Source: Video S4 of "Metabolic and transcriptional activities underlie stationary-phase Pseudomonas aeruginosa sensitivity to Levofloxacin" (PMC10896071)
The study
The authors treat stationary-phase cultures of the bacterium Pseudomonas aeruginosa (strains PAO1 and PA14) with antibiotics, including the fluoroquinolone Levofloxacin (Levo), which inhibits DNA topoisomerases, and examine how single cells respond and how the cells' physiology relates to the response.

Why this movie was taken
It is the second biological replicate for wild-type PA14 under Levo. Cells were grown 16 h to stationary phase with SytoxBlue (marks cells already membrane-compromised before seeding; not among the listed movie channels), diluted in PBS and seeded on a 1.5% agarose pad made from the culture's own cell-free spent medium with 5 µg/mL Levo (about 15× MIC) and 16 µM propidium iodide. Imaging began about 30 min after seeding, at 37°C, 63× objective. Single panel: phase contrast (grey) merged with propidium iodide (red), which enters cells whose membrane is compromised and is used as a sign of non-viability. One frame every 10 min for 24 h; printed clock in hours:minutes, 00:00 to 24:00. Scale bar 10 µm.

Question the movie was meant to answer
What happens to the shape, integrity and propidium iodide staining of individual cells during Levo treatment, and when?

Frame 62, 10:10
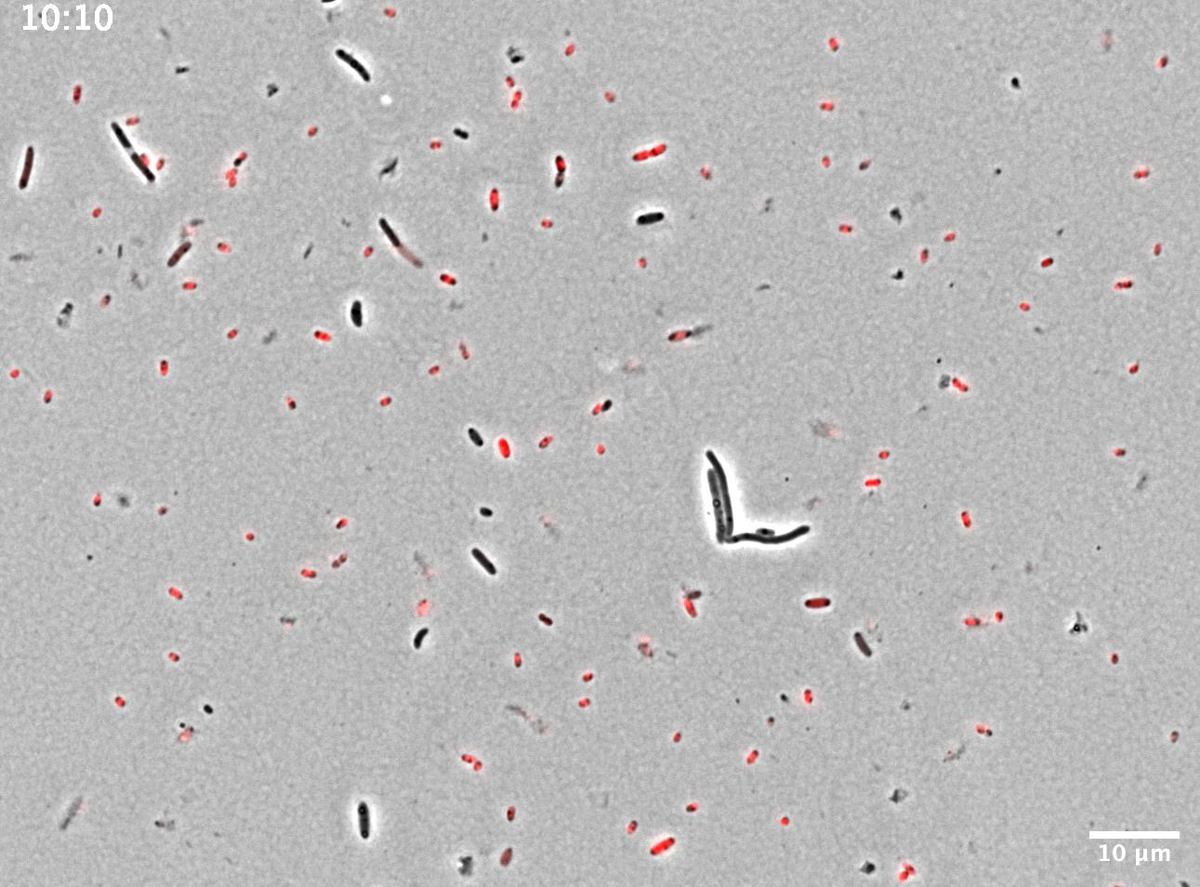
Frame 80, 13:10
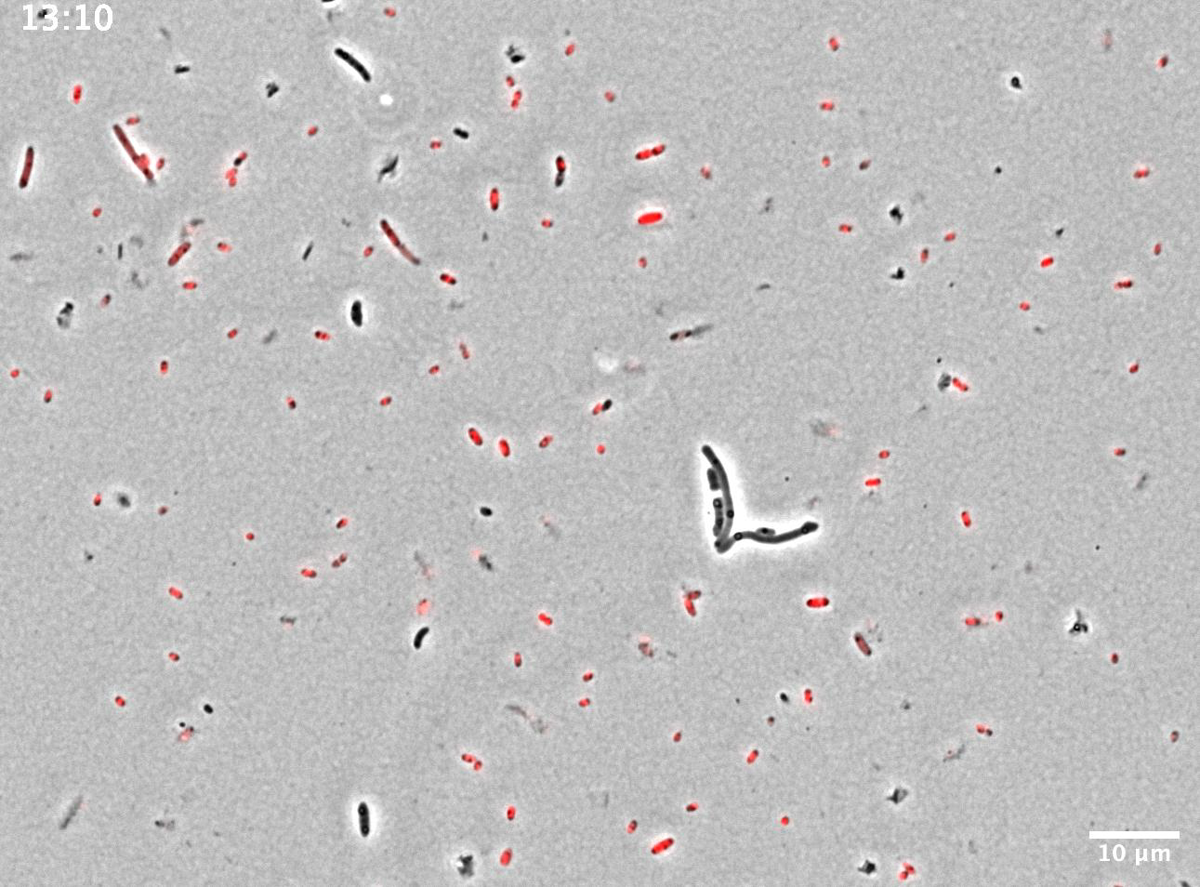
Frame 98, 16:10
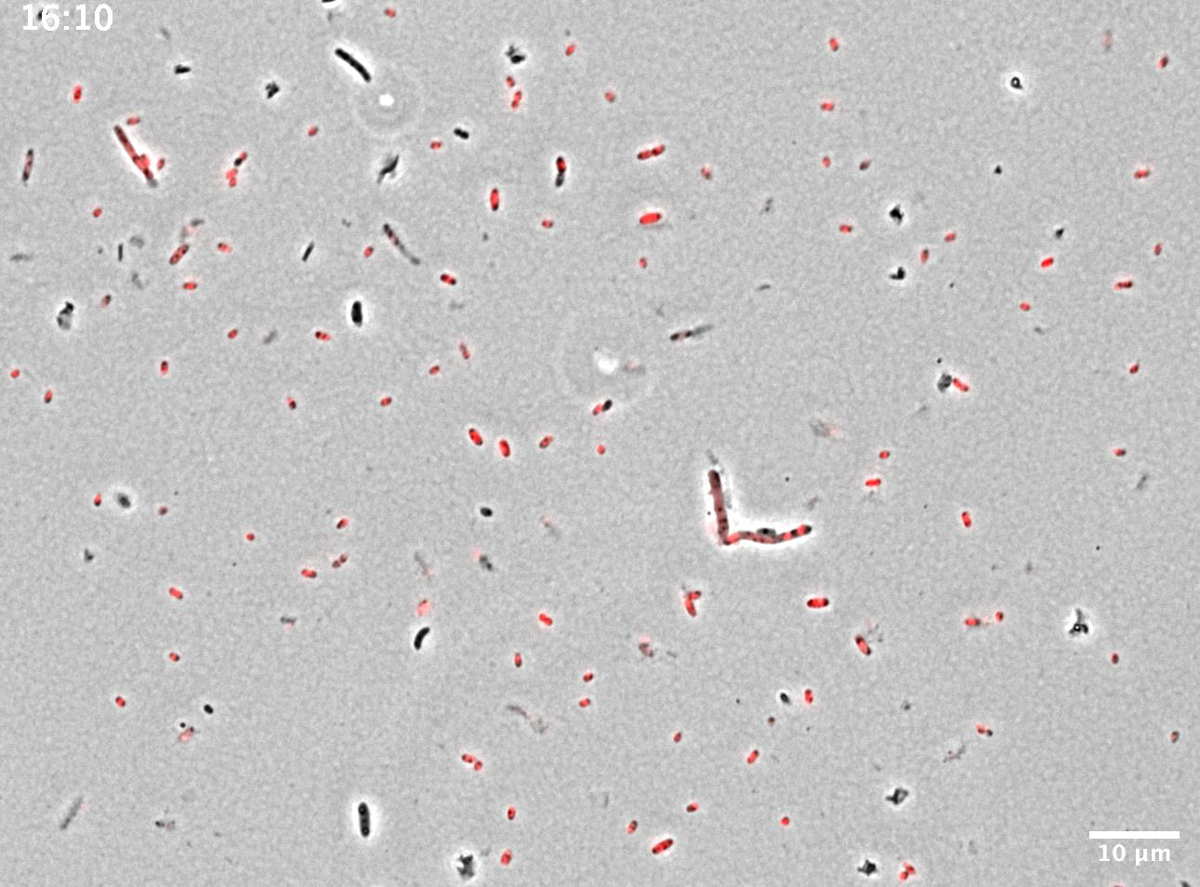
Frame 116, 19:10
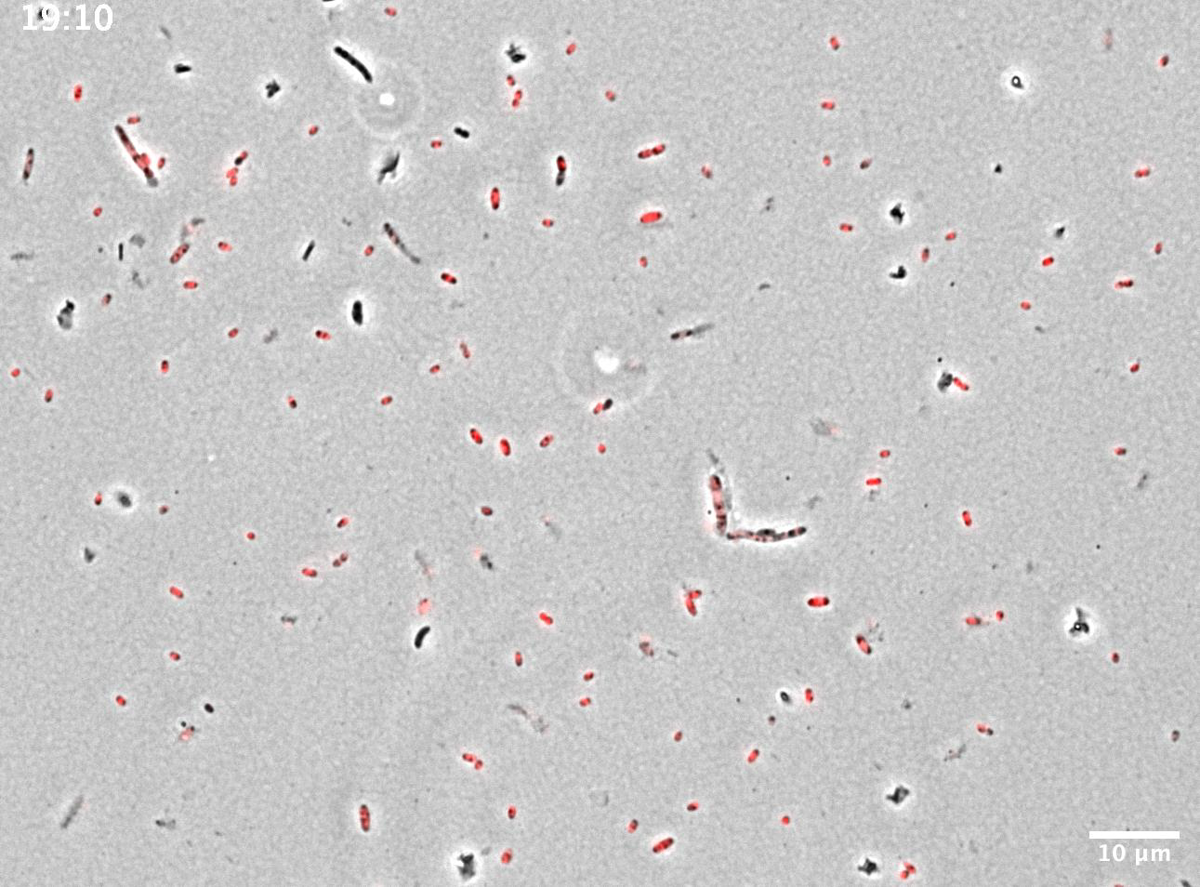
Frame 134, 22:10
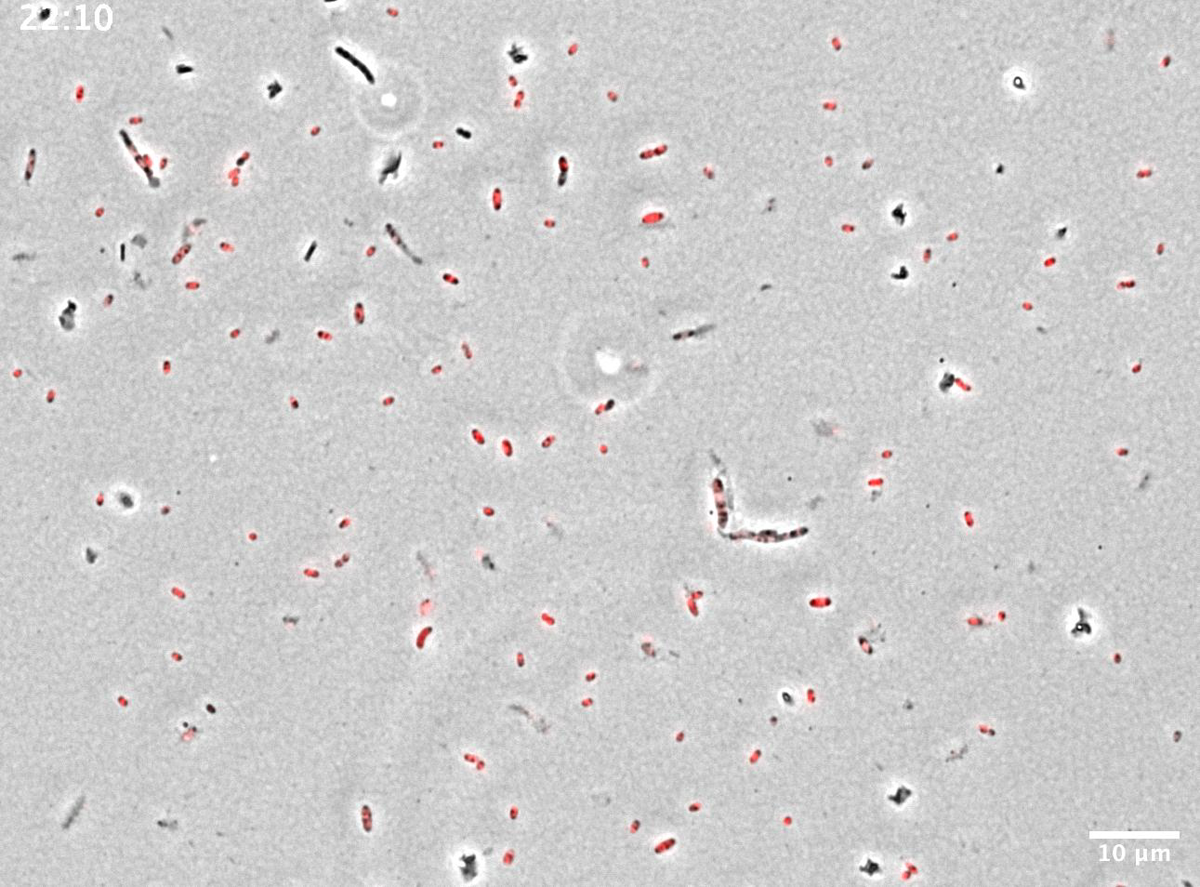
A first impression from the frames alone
After one arm bursts, the touching cells lose their membrane barrier in sequence. Seen: three long compartments exclude dye for over 13 h. One arm bursts between 13:30 and 13:40. The arm joined to it admits propidium iodide by 13:50, and the near half of the touching straight rod does so by 14:10. The far half stains only between 15:20 and 16:10. The order roughly follows distance from the burst arm and bend. Earlier in the movie, neighbours of bursting cells survived, so this local cascade is unusual. Inference: a burst could release lytic enzyme or pyocin locally, remove turgor or mechanical support, or strain a shared septum. A shared damage clock could explain the two related arms, but explains the separate straight rod less well. Counterevidence: a short dense body lying against the stained arm, probably its sister, stays dark for hours. This is a single cluster.

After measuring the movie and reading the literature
Attached sister sometimes leaks when one arm bursts
When one arm of a levofloxacin-treated PA14 bacterium burst, the arm still attached to it let dye in by the next frame or sooner in 3 of 6 cases counted, while the slower staining of a separate, already damaged rod beside it could be coincidence.

The decisive tests were not possible here: ten-minute frames cannot order burst and leak, and there is no septum marker or lysis mutant. What follows is timing, not cause.

The sequence is real, in one cluster. Two long arms of a late-growing lineage met at a bend. The upright arm burst between 13:30 and 13:40; the joined arm was PI-positive along its length at 13:50; the lower half of a separate rod stained at 14:10 and its upper half from about 15:40. Drift and cuts are excluded.

The attached arm. In the two PA14 wild-type movies, 3 of 6 end-joined neighbours were PI-positive by the frame after the burst was first seen; without this cluster, 2 of 5. Distant cells did so in 2 of 135 opportunities, the same cells being recounted. An open or fragile division site would explain this but was not seen. Against it: the other three lasted about 1, 2.5 and 5 h, PAO1 gave 0 of 5, and the first dye was brightest mid-arm, not at the bend.

The separate rod. It was not a healthy bystander: a cleared gap had formed by 10:20-10:50, three hours before the burst. When its lower half stained, the gap closed in the same frame. Its delays are also not rare: distant cells stained in 8 of 135 opportunities within 4 frames and 29 of 135 within 13. In its favour, 0 of 13 distant cells stained in this window, and the rod straightened when the arm vanished. One rod cannot decide.

Touching without end-joining. A parallel rod stayed sealed about three hours after its neighbour burst, a side branch stained slowly, and the small body here stayed dark. This speaks against a strong diffusing lytic product, on very few bodies. In PAO1 two of five neighbours were intact at 20 frames, but three lysed within about ten frames of their partner, which fits a shared clock or a slow effect.

A shared sibling clock remains a serious rival: constricted pairs redden together without a burst in PA14 replicate 1 and in ΔrecA.

Source Figs 2 and 3, and the text and supplement passages read, report lysis, septation and PI uptake at fixed hours without contact analysis. The nearest paper opened, PMC8609362, notes a reporter-negative PA14 cell lysing with its microcolony. What remains new is the dye timing in attached arms under levofloxacin: a small new instance of a known kind.

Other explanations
Shared damage clock in siblings, burst not causal (about 33%). For: a constricted PA14 pair reddens together by frame 36 without a burst while a touching cell holds to about frame 44 (other3); in ΔrecA a constricted pair, and later a touching clump, redden within a few frames without explosive lysis; three of five PAO1 neighbours lysed within about ten frames of their partner, without PI. Against: burst and stain fall within a frame in three PA14 pairs. Ten-minute frames cannot order burst and leak.
Mechanical or turgor release on the rod (about 8%). For: it straightens at frame 83 and its gap collapses at 86. Against: one case; the parallel rod whose neighbour burst at frame 44 did not leak for about 20 frames.
Released lytic enzyme or pyocin (about 6%). For: rough order of staining; in biofilms explosive lysis needs the pyocin endolysin (PMC4834629); successive PAO1 lyses would also fit. Against: by the next frame 0 of 3 touching but not end-joined bodies (main 38 side branch, main 44 rod, small body here) had stained; the small body stays dark for hours; two of five PAO1 neighbours were intact at 20 frames.
Optical or display artefact (about 3%). Halo loss probably explains part of the rod's darkening at frame 83, but not PI onset from zero.

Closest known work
PMC8609362 (passages opened), nearest: PA14 ΔxerC with incompletely separated chains; the Fig 7 legend notes a cell without pyocin-reporter signal that lysed with the other cells in its microcolony. Same: PA14 relatives lysing together. Differs: xerC mutant, no levofloxacin, no timing of PI entry. Left as new: only PI timing in attached arms under levofloxacin, 3 of 6.
PMC4834629 (passages opened): stress-induced explosive lysis needing pyocin endolysin; 33 of 156 rods that rounded were dividing. Same lysis type; no neighbour damage in the passages read.
PMC8131026 (abstract only): holins in explosive lysis.
PMC10896071 (source; passages, Figs 2 and 3): lysis and PI uptake, no contact analysis.
Six searches found no paper timing PI entry in touching cells after a neighbour's burst under a fluoroquinolone; that is a limited search.

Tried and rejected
Needed tests not run or not possible: imaging every few seconds to order burst and leak; a dye or marker for an open septum; endolysin and pyocin mutants; blind scoring of joined versus touching; shuffled-position statistics. No significance test was made: few, related, post-hoc cases, with distant cells recounted.
The first burst detector fired on jumps at frames 1-2 and 25-26 and was discarded; frames were then registered. The detector finds contact bursts incompletely (it did not list the joined arm itself among frame-82 neighbours), so 3 of 6 is not a census. Debris in PAO1 gave false hits, removed on viewing. Other3 frame 50 is one cell ballooning, not a contact burst, yet remains in the 135 background. Small-body box missed. Many of the 21 'at risk' objects in a check are tiny or debris. PI display looks weaker in PAO1 ghosts, so its negatives weigh less. ΔrecA was viewed in one region only.

